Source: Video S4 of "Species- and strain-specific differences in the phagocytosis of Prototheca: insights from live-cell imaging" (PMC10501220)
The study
Prototheca are non-photosynthetic algae; some species infect cattle and humans. The authors film mouse and human macrophages together with strains of P. bovis or P. wickerhamii and score whether, when and how algal cells are taken up and processed.

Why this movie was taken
It belongs to the experiments with human cells. Human macrophages, differentiated for 6 days with GM-CSF from CD14+ blood monocytes of healthy donors, were given unopsonized P. wickerhamii strain HP50 (a clinical isolate) at one alga per macrophage. Grey is transmitted light. Red is LysoTracker Red, a dye for acidic compartments; the authors use a red halo around an internalized alga as a sign of early phagosome maturation. Single panel, x20 objective, 37°C and 5% CO2. One image per minute for 1 h (61 frames); the printed clock runs from 00:00:00 to 00:01:00, which fits days:hours:minutes. Scale bar 20 µm.

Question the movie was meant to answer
How do human macrophages and P. wickerhamii cells interact over one hour; are any algae taken up, and if so when, and does the red signal change around them?

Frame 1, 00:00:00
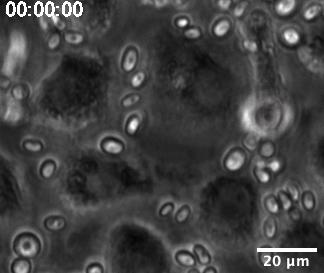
Human monocyte-derived macrophages are meeting *P. wickerhamii*, a walled, non-photosynthetic alga. The macrophages are spread flat, with thick, dark, granular central bodies and thin margins that are hard to trace. One is rounded, with a bright rim and a long process, so it is probably less firmly attached. The algae are refractile ovals, mostly about 5-8 µm long; a larger round one with internal structure may be a mature cell preparing to divide into daughter spores.

In phagocytosis generally, receptors bind a particle, actin pushes membrane around it, and the sealed phagosome then acidifies through proton pumping and fusion with endosomes and lysosomes. Because these algae are unopsonized, the macrophages must recognize the wall directly or through factors they secrete themselves. The experiment asks whether that is enough for uptake within an hour, and whether LysoTracker then gathers around the alga.

At this starting point, algae outnumber macrophages locally despite the 1:1 dose. Many lie singly or clustered beside the cell bodies, probably over or against thin margins, but transmitted light alone cannot separate contact from engulfment. No LysoTracker halo is evident around any alga, so there is no sign yet of an acidified algal phagosome, although a newly closed one could also lack signal.

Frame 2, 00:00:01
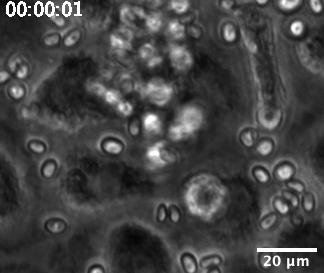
The algae and loose material are still settling onto the macrophage layer. *Prototheca* has no flagella, so the algae that shifted, turned or vanished within this minute, including most of the row beside the central macrophage and the large round alga, were probably carried by fluid and not yet firmly held. Others, such as the ovals beside the lower-left macrophages, barely moved, so they are resting on the dish or weakly bound.

Bright, blurred clumps now lie over the central macrophage, along with a granular ring about 14 µm wide near its lower edge. They appeared too abruptly for growth or uptake, and their blur suggests algal aggregates, debris or loose cells above the focal plane.

The elongated macrophage has kept its process but lost the bright rim at its end, so what I called its rounded body was probably partly a loose cell lying over it. No engulfment or LysoTracker halo is visible.

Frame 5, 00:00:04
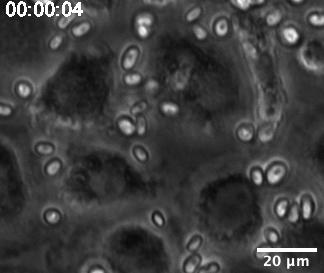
The elongated macrophage appears to be capturing its first alga. Over three minutes one oval moved about 4.6 µm to the cell's tip, while the alga beside it shifted about 2 µm. The tip drew out to a point toward the oval at minute 3, and by minute 4 its thin edges flank the alga, whose dark outline has faded. A protrusion reaching out to meet an alga that travels about twice as far as its neighbour fits tethering and pulling by actin, perhaps an early phagocytic cup, though the neighbour's movement shows that drift may have contributed. Closure cannot be judged yet, and no LysoTracker halo is visible, as expected before a phagosome seals and acidifies.

Elsewhere the algae are still only loosely held. The bright clumps cleared within a minute, and the granular ring shifted and then vanished, confirming that they were unattached material. Several algae now lie between the triangular and central macrophages. An oval over the central macrophage changed place from minute to minute, so it was probably not yet firmly bound.

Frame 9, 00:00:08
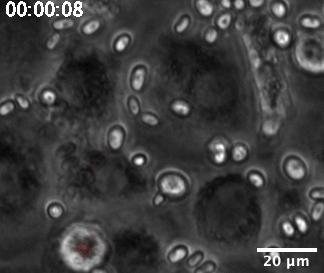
The elongated macrophage has kept the alga it caught, which strengthens the case for capture. The alga stays lodged in the tip through minute 8, pale and without a sharp dark outline, while its former neighbour drifts several micrometres away. Firm binding within an actin-driven cup, or already full enclosure, would explain this, but a sealed phagosome cannot be shown here. No LysoTracker surrounds this alga, so any phagosome is not yet detectably acidic.

The round macrophage may be tethering another: a small oval turns at its margin but stays put as its larger partner moves off. Its sharp outline suggests it is still outside.

The first LysoTracker signal lies within a granular round body about 15 µm wide. It appeared at minute 5, vanished, and a similar body returned at minute 8, so it is probably a loose, rounded phagocyte with its own acidic compartments, not an algal phagosome. The earlier granular ring may likewise have been a drifting cell. The large alga beside the lower-left macrophage also arrived abruptly, by drift rather than growth.

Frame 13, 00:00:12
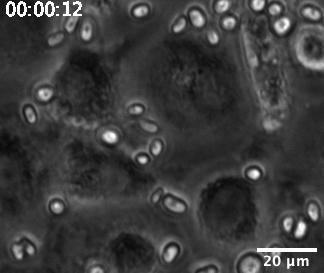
The elongated macrophage is holding its first alga firmly: eight minutes after capture it still sits in the cell's tip, now paler and less distinct, while free algae nearby have scattered. This fits enclosure by the cell better than loose sticking, though a closed phagosome is still unproven. No LysoTracker halo surrounds it, so any compartment has not detectably acidified.

The round macrophage also keeps an oval at its margin. This alga turns but does not leave, which suggests surface binding, and its crisp outline suggests it remains outside.

Between the triangular, central and lower-left macrophages, ovals keep changing places. By minute 12 several surround a small gap there, one with a fading outline against a thin pale edge. That may be a first membrane contact, but a change in focus would look similar. The oval over the central macrophage drifted off without uptake.

The LysoTracker-containing round body was gone by minute 9, supporting a loose, drifting cell.

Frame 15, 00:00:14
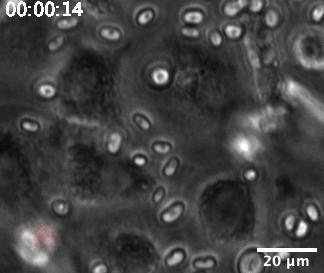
The elongated macrophage still holds its alga at minute 13, pale and lodged in the tip, so it has kept its grip for nine minutes. At minute 14, bright, blurred clumps and a rod-like object arrive over the tip. They came within one minute and lie out of focus, so they are probably loose debris or detached cells, and whether the alga is still held cannot be read.

The round macrophage keeps its small oval at the margin, still sharply outlined and turning in place, which fits surface tethering without engulfment.

Between the triangular, central and lower-left macrophages, the ovals have again rearranged and all show dark outlines. This weakens my suggestion of membrane contact there; tilt or focus more likely caused the fading. A refractile alga has drifted onto the central macrophage.

LysoTracker signal returns only in another abruptly arriving, blurred body at lower left, probably a floating cell with its own acidic compartments. No visible alga has a halo.

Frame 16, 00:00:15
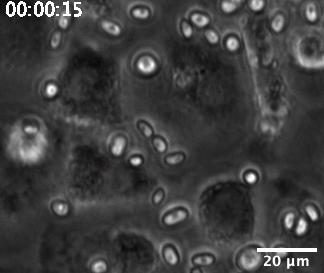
The elongated macrophage seems to have come through the passing debris intact: the bright clumps cleared within a minute, uncovering a rounded tip that still contains pale, ring-like structure. That is compatible with the first alga still being held, but its outline is too indistinct to identify it or show a sealed phagosome. No LysoTracker surrounds the tip.

The round macrophage keeps its small oval at the upper margin, nearly stationary and sharply outlined, so the alga is probably bound but outside. In contrast, the refractile alga near the central macrophage moved about 6 µm, and the ovals between cells rearranged again, so these remain loosely held.

The LysoTracker-containing body has gone. A blurred, granular body without visible LysoTracker, possibly the same cell, now overlaps an oval farther up the left side. An oval already lay there a minute earlier, so this could look like uptake but is more probably a floating cell drifting across it.

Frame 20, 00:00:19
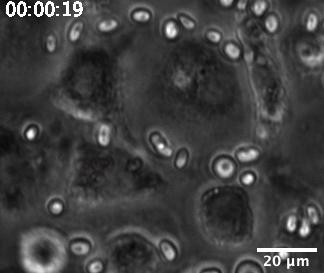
The lower-left macrophage has probably engulfed an alga. A small oval stayed refractile at its flank through minute 17. At minute 18 the bright alga was gone and a dark, ring-like body of similar size lay in the same place, still there at minute 19. Loss of refractility without displacement fits envelopment by cytoplasm, although the alga drifting off to expose a vacuole cannot be excluded. No LysoTracker halo surrounds it, so acidification is not yet detectable. This cell has also advanced a thin edge toward the algae beside it.

A neighbouring oval travelled steadily about 6 µm to the triangular macrophage's thickened lower margin and lost its dark outline. This suggests tethering at a membrane ruffle, perhaps early engulfment.

The elongated macrophage's tip has narrowed, leaving a small pale body just beyond it; whether it still holds its first alga is now doubtful. The round macrophage keeps its oval outside, while a large round alga drifted some 40 µm, unbound. The blurred left-hand body disappeared within a minute, supporting drift rather than uptake.

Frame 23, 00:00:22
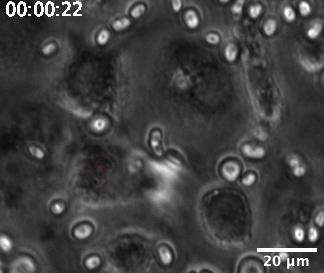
The lower-left macrophage still holds its probable engulfed alga. The dark, ring-like body keeps its place in the flank through minute 21, which favours an internal compartment over a passing cell. At minute 22 it turns pale as bright, blurred debris drifts over that end of the cell, so a focus effect is more likely than processing. Faint LysoTracker becomes clearer at minutes 21-22 in the dark cell body, roughly 10 µm from this ring. It therefore reports the macrophage's own acidic compartments, probably lysosomes, and not a maturing algal phagosome.

The oval at the triangular macrophage's lower margin stays within a few micrometres but repeatedly turns, ending nearly end-on with a crisp dark outline. That supports a loose surface tether and weakens my suggestion of early engulfment.

The round macrophage likewise keeps its small oval outside, and the pale body just beyond the elongated macrophage's tip remains there without LysoTracker. Algae along the upper margins reshuffle each minute, so most are still unbound.

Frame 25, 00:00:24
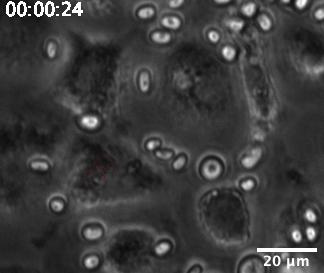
The lower-left macrophage still carries its probable internalized alga. Once the debris cleared at minute 23, the dark, ring-like body reappeared in the same flank and is distinct at minute 24, supporting the view that its brief pallor was a focus effect. LysoTracker spreads from a compact spot into a faint, wider patch in the main cell body, still about 10 µm away. This is probably the cell's own acidic compartments shifting or moving through focus; none forms a halo around the ring, so phagosome maturation is not detectable.

Elsewhere, binding still appears weak. The oval below the triangular macrophage turns from end-on to lengthwise and moves about 3 µm, remaining refractile and probably only tethered. Three ovals beside the lower-left macrophage pivot but stay grouped, while the large round alga slips about 6 µm. The round macrophage's small oval remains outside. A granular body crossed an oval beside the triangular macrophage at minute 23, then left with the oval still there, so it did not take it up.

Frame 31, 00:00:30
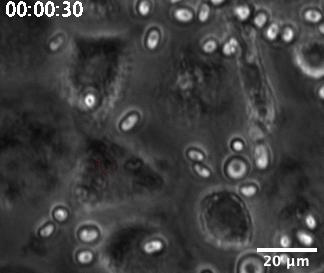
The triangular macrophage now appears to be drawing in the oval it had tethered, reviving the early-engulfment idea I had weakened. From minute 24 to 30 the alga moves in steps about 7 µm toward the cell body, turns end-on, and its broad dark outline shrinks. Meanwhile the cell's granular, ruffled margin extends down both sides, so the alga now lies within the cell's outline. Sustained inward movement at about 1 µm per minute fits actin pulling a receptor-bound particle while membrane wraps it. It is still bright, however, so it may be in an open cup or riding on top. No LysoTracker surrounds it.

The lower-left macrophage retains its ring-like body, and its faint LysoTracker patch remains separate, so there is still no evidence of acidification around the ring.

One oval has turned lengthwise against the pale body at the elongated macrophage's tip, perhaps tethered. The round macrophage's alga stays outside, while the ovals between cells keep drifting.

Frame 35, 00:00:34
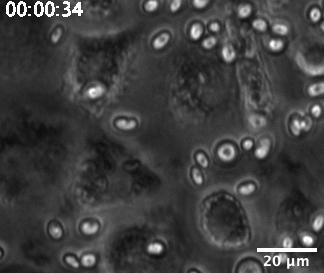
The macrophages are holding algae without clearly enclosing them. The triangular macrophage's oval stays within the cell outline and ends about 3 µm farther in. However, it jumps back and forth by up to 3-4 µm and turns every minute, still bright. A tightly wrapped alga should not swing so freely, so my reading of steady inward pulling was too strong; it is more probably tethered on the surface or in an open cup. The bright oval over the bottom macrophage behaves similarly, turning almost in place.

The elongated macrophage's tip shortens by several micrometres, and the pale body follows it by about 3.5 µm, now showing a ring-like outline. This shared movement suggests attachment and revives the possibility that it is the first alga, though a membrane bleb would also fit. The oval beyond it pivots and is left slightly behind, so it is bound weakly, if at all.

The lower-left macrophage keeps its ring-like body, while its separate LysoTracker patch fades from view, perhaps through bleaching or focus. No alga has a halo.

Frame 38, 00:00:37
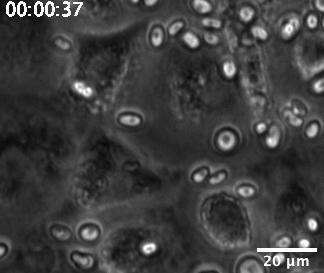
The elongated macrophage appears to be pulling its tip contents back toward the cell body and taking the pale, ring-like body with them. From minute 34 to 37 this body moves about 7 µm inward and ends within the cell outline, while a dark, vacuole-like spot nearby shifts in the same direction. Their shared movement favours contractile retraction of the tip and supports the body being held by or inside the cell. It could be the first alga in a phagosome, although a bleb or vacuole remains possible. A narrow granular tail stays behind, with a small round alga and its neighbour now just beyond it, perhaps through drift.

The algae over the triangular and bottom macrophages keep tumbling and stay very bright, consistent with loose attachment on the surface. Another oval touches the lower-left macrophage's edge at minute 36 and leaves a minute later, so contact alone does not ensure binding. That cell's ring-like body persists. No alga has a LysoTracker halo.

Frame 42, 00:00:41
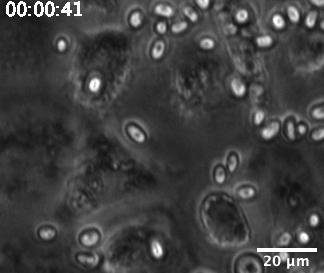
The elongated macrophage keeps retracting its tip and now seems to draw algae along with it. From minute 37 to 41 the pale, ring-like body moves another 3-4 µm toward the cell body, and the small alga just beyond it follows in small, same-direction steps by about as much, ending in line with the granular tail. A membrane tether shortened by actomyosin could produce this, so my suggestion that this alga arrived by drift looks less likely for its present movement. Its larger neighbour follows less far, perhaps held to it. Another oval slides about 7 µm down the cell's side to the narrowing tip, where a thin cell edge runs to it, possibly a second tether. All three remain refractile, so engulfment is not shown.

The algae over the triangular and bottom macrophages still tumble, and the large round alga leaves. The lower-left cell's ring-like body is less distinct at minute 41. No alga has a LysoTracker halo, so binding is still outpacing any detectable phagosome acidification.

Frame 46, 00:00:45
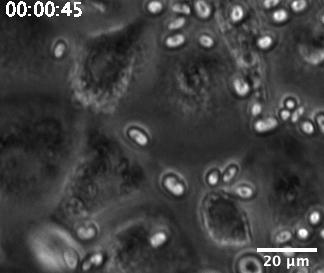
The triangular macrophage has lost the oval it seemed to be drawing in. The alga turns and shifts about 5 µm to the cell's lower margin at minute 42 and is gone by minute 43, leaving no ring-like body there. Release from a weak surface tether explains this better than uptake, so my early-engulfment reading was wrong. The cell's ruffled margin remains, so ruffling and contact did not secure the particle.

The lower-left macrophage may be starting to cover an alga that has rested beside its lower edge since about minute 23. At minutes 44-45 this alga's dark outline and outer halo fade while free algae keep theirs, much as the elongated cell's first alga changed on capture. A thin lamella spreading over it would do this, but a blurred object drifts in close by at minute 45, so a brief optical effect is possible.

The elongated macrophage keeps reeling in its algae: the small alga beyond its tip and the larger neighbour creep 2-3 µm inward, still bright and probably outside. At minute 45 the round macrophage's upper edge appears drawn toward its long-held oval, perhaps a thin protrusion; one frame cannot establish a cup. The bottom macrophage's alga still tumbles. No LysoTracker halo is visible around any alga.

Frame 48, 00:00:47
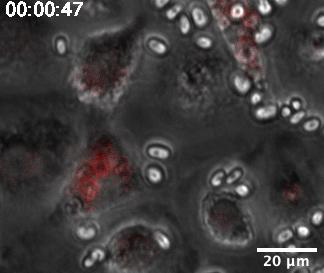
The macrophages' acidic compartments have become visible together. LysoTracker appears in most cells between minutes 45 and 46 and persists, strongest in the lower-left and elongated cells and absent from the central one. Separate cells are unlikely to acidify in step within a minute; in the same study's movie of human macrophages with *P. bovis* the signal builds gradually over about half an hour. A change in detection is therefore more probable, and earlier missing halos were weak evidence against acidification.

In the elongated macrophage, LysoTracker rims the dark-cored ring, about 6 µm wide, not the pale body that may be the first alga. That ring was already in the tip at minute 1, before capture, so it is probably a lysosomal vacuole or something taken up earlier. The pale body lies closer to the tip, with only weak, unrimmed signal. The two algae beyond it move another 4 µm or so inward, still refractile, as tethers retract.

In the lower-left macrophage, weak signal overlaps the minute-18 ring without rimming it, and a lobed cluster at the cell margin is unlabelled. Two round structures in the body are rimmed; at least one was there from the first minutes, so it is not an uptake seen here. The alga at the lower edge still lacks its dark outline after the nearby blur has gone, which favours covering by a thin cell edge.

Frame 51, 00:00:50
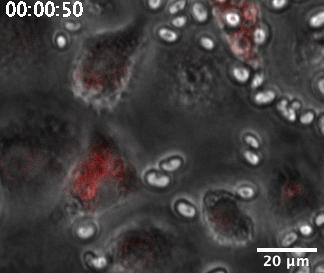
The elongated macrophage keeps pulling its tip in, and its LysoTracker-rimmed, dark-cored ring persists through every minute to 50 while moving about 3 µm toward the cell body. This stability favours a real acidic compartment over passing noise. Because that ring was in the cell before the first alga was caught, it does not show that the alga's phagosome acidified; the granular tip below it, where the pale body lies, carries only weak signal without a rim. The algae beyond the tip follow by about 3-6 µm and the smallest now nearly touches it. They remain refractile, so they are gathered but not visibly engulfed. A bright alga over this cell's main body also shifts 2-3 µm and is probably on top, despite LysoTracker around it.

The bottom macrophage has lost its tumbling alga: it slid across the cell at minute 48 and was gone at 49, leaving no ring, so release is likelier than uptake. The round macrophage keeps its oval against a thin edge while two neighbours leave, which supports selective tethering, without a closed cup.

The lower-left macrophage's minute-18 ring still has no distinct LysoTracker rim. The alga at its lower edge stays without a dark outline, so it is probably partly covered.

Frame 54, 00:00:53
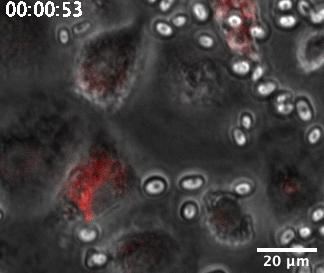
The elongated macrophage is towing a string of algae. From minute 50 to 53 its tip and LysoTracker-rimmed ring shift another 2 µm toward the cell body. The nearest two algae, the next oval and a four-lobed cluster, possibly daughter spores or an aggregate, follow by about 2-3 µm while keeping their order. Free algae nearby move independently, so a retracting membrane strand, perhaps with algae sticking to one another, explains this better than drift. All remain refractile and without halos: gathered, not visibly engulfed.

The lower-left macrophage sends acidic compartments toward the alga at its margin. By minute 51 LysoTracker forms a narrow streak beside the unlabelled, probably nuclear region, ending about 4 µm from the alga, and it persists. Lysosomes probably moved along microtubules; whether the alga drew them is a guess. The alga is still bright, but it has lacked its dark outline since about minute 45, so the cell edge may already cover it and uptake may have begun before the streak formed. The minute-18 ring has no distinct halo.

The round macrophage keeps its oval at the margin without visible enclosure.

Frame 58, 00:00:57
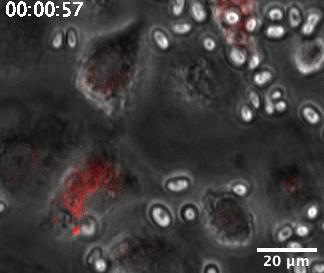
The lower-left macrophage is now bringing an acidic compartment right up to an alga. A compact LysoTracker spot advances about 6 µm from the streak's end over four minutes, separates from it and settles against the alga, which shifts about 2 µm toward the cell and by minute 57 is duller and smaller in its bright area. Coming after the alga lost its dark outline at minutes 44-45, this fits continuing enclosure with lysosomes delivered to a forming or newly closed phagosome. In other macrophages, taking up antibody-coated particles, moving endolysosomes contact nascent phagosomes and promote uptake (PMC7360967); whether that applies here is a guess. The signal touches only one side and is not a halo, so a lysosome in the adjacent margin remains possible. The minute-18 ring still has no distinct halo.

The elongated macrophage keeps reeling in its string: the nearest alga reaches the tip and looks partly overlapped by cytoplasm, perhaps a beginning cup. The four-lobed cluster loosens into separate bodies, as it already was a few minutes before, so a shifting aggregate is likelier than spore release. A nearby pair moves about 7 µm toward the string, possibly tethered too.

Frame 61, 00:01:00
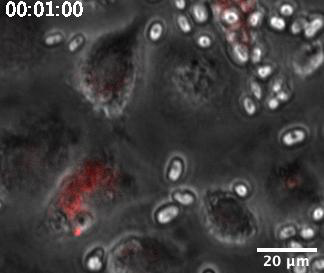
The lower-left macrophage has probably engulfed the alga that its acidic compartments had approached. Between minutes 57 and 58 the alga loses most of its remaining refractility and becomes a dark-centred ring with one bright side, about 3 µm farther into the cell, and it stays there to minute 60. It looks like the last visible step of an enclosure that began when its dark outline faded at minutes 44-45. A similar final change marked the alga probably taken up at minute 18, so the two events support each other. LysoTracker now touches this ring from the cell-body side and as a compact spot at its outer edge, which fits lysosomes docking on a new phagosome. It is still not a full halo, so maturation is at most beginning.

The elongated macrophage draws its string, including the recently joined pair, another 1-3 µm inward, while a free alga drifts about 10 µm the other way. The loosened cluster only pivots and stays together, which again fits an aggregate. The round macrophage's oval remains tethered outside.

Over the hour, binding was common, but probable uptake was rare and acidification around algae only suggestive.

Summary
Human macrophages sample a shifting population of walled, nonmotile algae: most contacts fail, some algae are tethered, and few seem to be engulfed. The elongated macrophage captured an oval at its tip around minute 4; it lost its dark outline and can be followed as a pale body into the retraction that began at about minute 34. That cell then drew a string of algae toward its body until minute 60. The triangular and bottom macrophages lost their algae by minutes 43 and 49, while the round macrophage kept an oval, apparently the same one, at its margin without enclosing it. The lower-left macrophage probably engulfed one alga at minute 18 and another in two steps: its dark outline faded at minutes 44-45, and at minutes 57-58 it became a dark-centred ring farther inside. In general, a sealed phagosome acidifies by proton pumping and fusion with endosomes and lysosomes. Here LysoTracker appeared in most macrophages at minutes 45-46, probably through changed detection, then extended in the lower-left cell toward its second alga.

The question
The movie answers partly. Binding is clear but usually reversible. Uptake without added opsonins is probable for two algae in the lower-left macrophage (minute 18; minutes 44-58) and fairly likely for the elongated cell's first alga (from minutes 4-6). Rare uptake agrees with later work from overlapping authors, in which human macrophages take up *P. wickerhamii* much less than *P. bovis* (PMC12153285). Transmitted light cannot prove closure. LysoTracker touches the second ring in the lower-left cell at minutes 57-60 on two sides, but no complete halo formed around any alga seen to be taken up. The minute-18 ring had weak overlapping signal without a rim. The rimmed ring in the elongated cell is not its first alga: it was present at minute 1, before capture, and is probably a vacuole or an earlier particle. Before minute 45 the signal was mostly below display, so acidification cannot be timed, and one field cannot give an uptake rate.

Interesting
1. The lower-left cell's second alga lost its dark outline at minutes 44-45, acidic compartments approached from minute 51, and it became a ring at minutes 57-58. Lysosomes may be sent to an alga already being covered, and may help finish uptake; in uptake of antibody-coated particles, endolysosomes contact nascent phagosomes and promote engulfment (PMC7360967). Fairly sure of the order, though signal before minute 45 is missing; unsure of the cause. Test: image LysoTracker with actin and membrane markers, and depolymerize microtubules.

2. The elongated macrophage drew several algae inward in order while free algae drifted. Retraction strands might gather algae for later uptake, or algae may stick to one another. Fairly sure of the coordinated movement, unsure of tethers. Test: label membrane, inhibit myosin II, and follow the cells for longer.

3. The round macrophage held an oval for most of the hour without visible engulfment, while other cells lost theirs. Wall chemistry, receptors or cell state may separate binding from uptake. Moderately sure, since identity was followed only by position. Test: stain external algae, block β-glucan or mannose receptors, and compare opsonized algae.

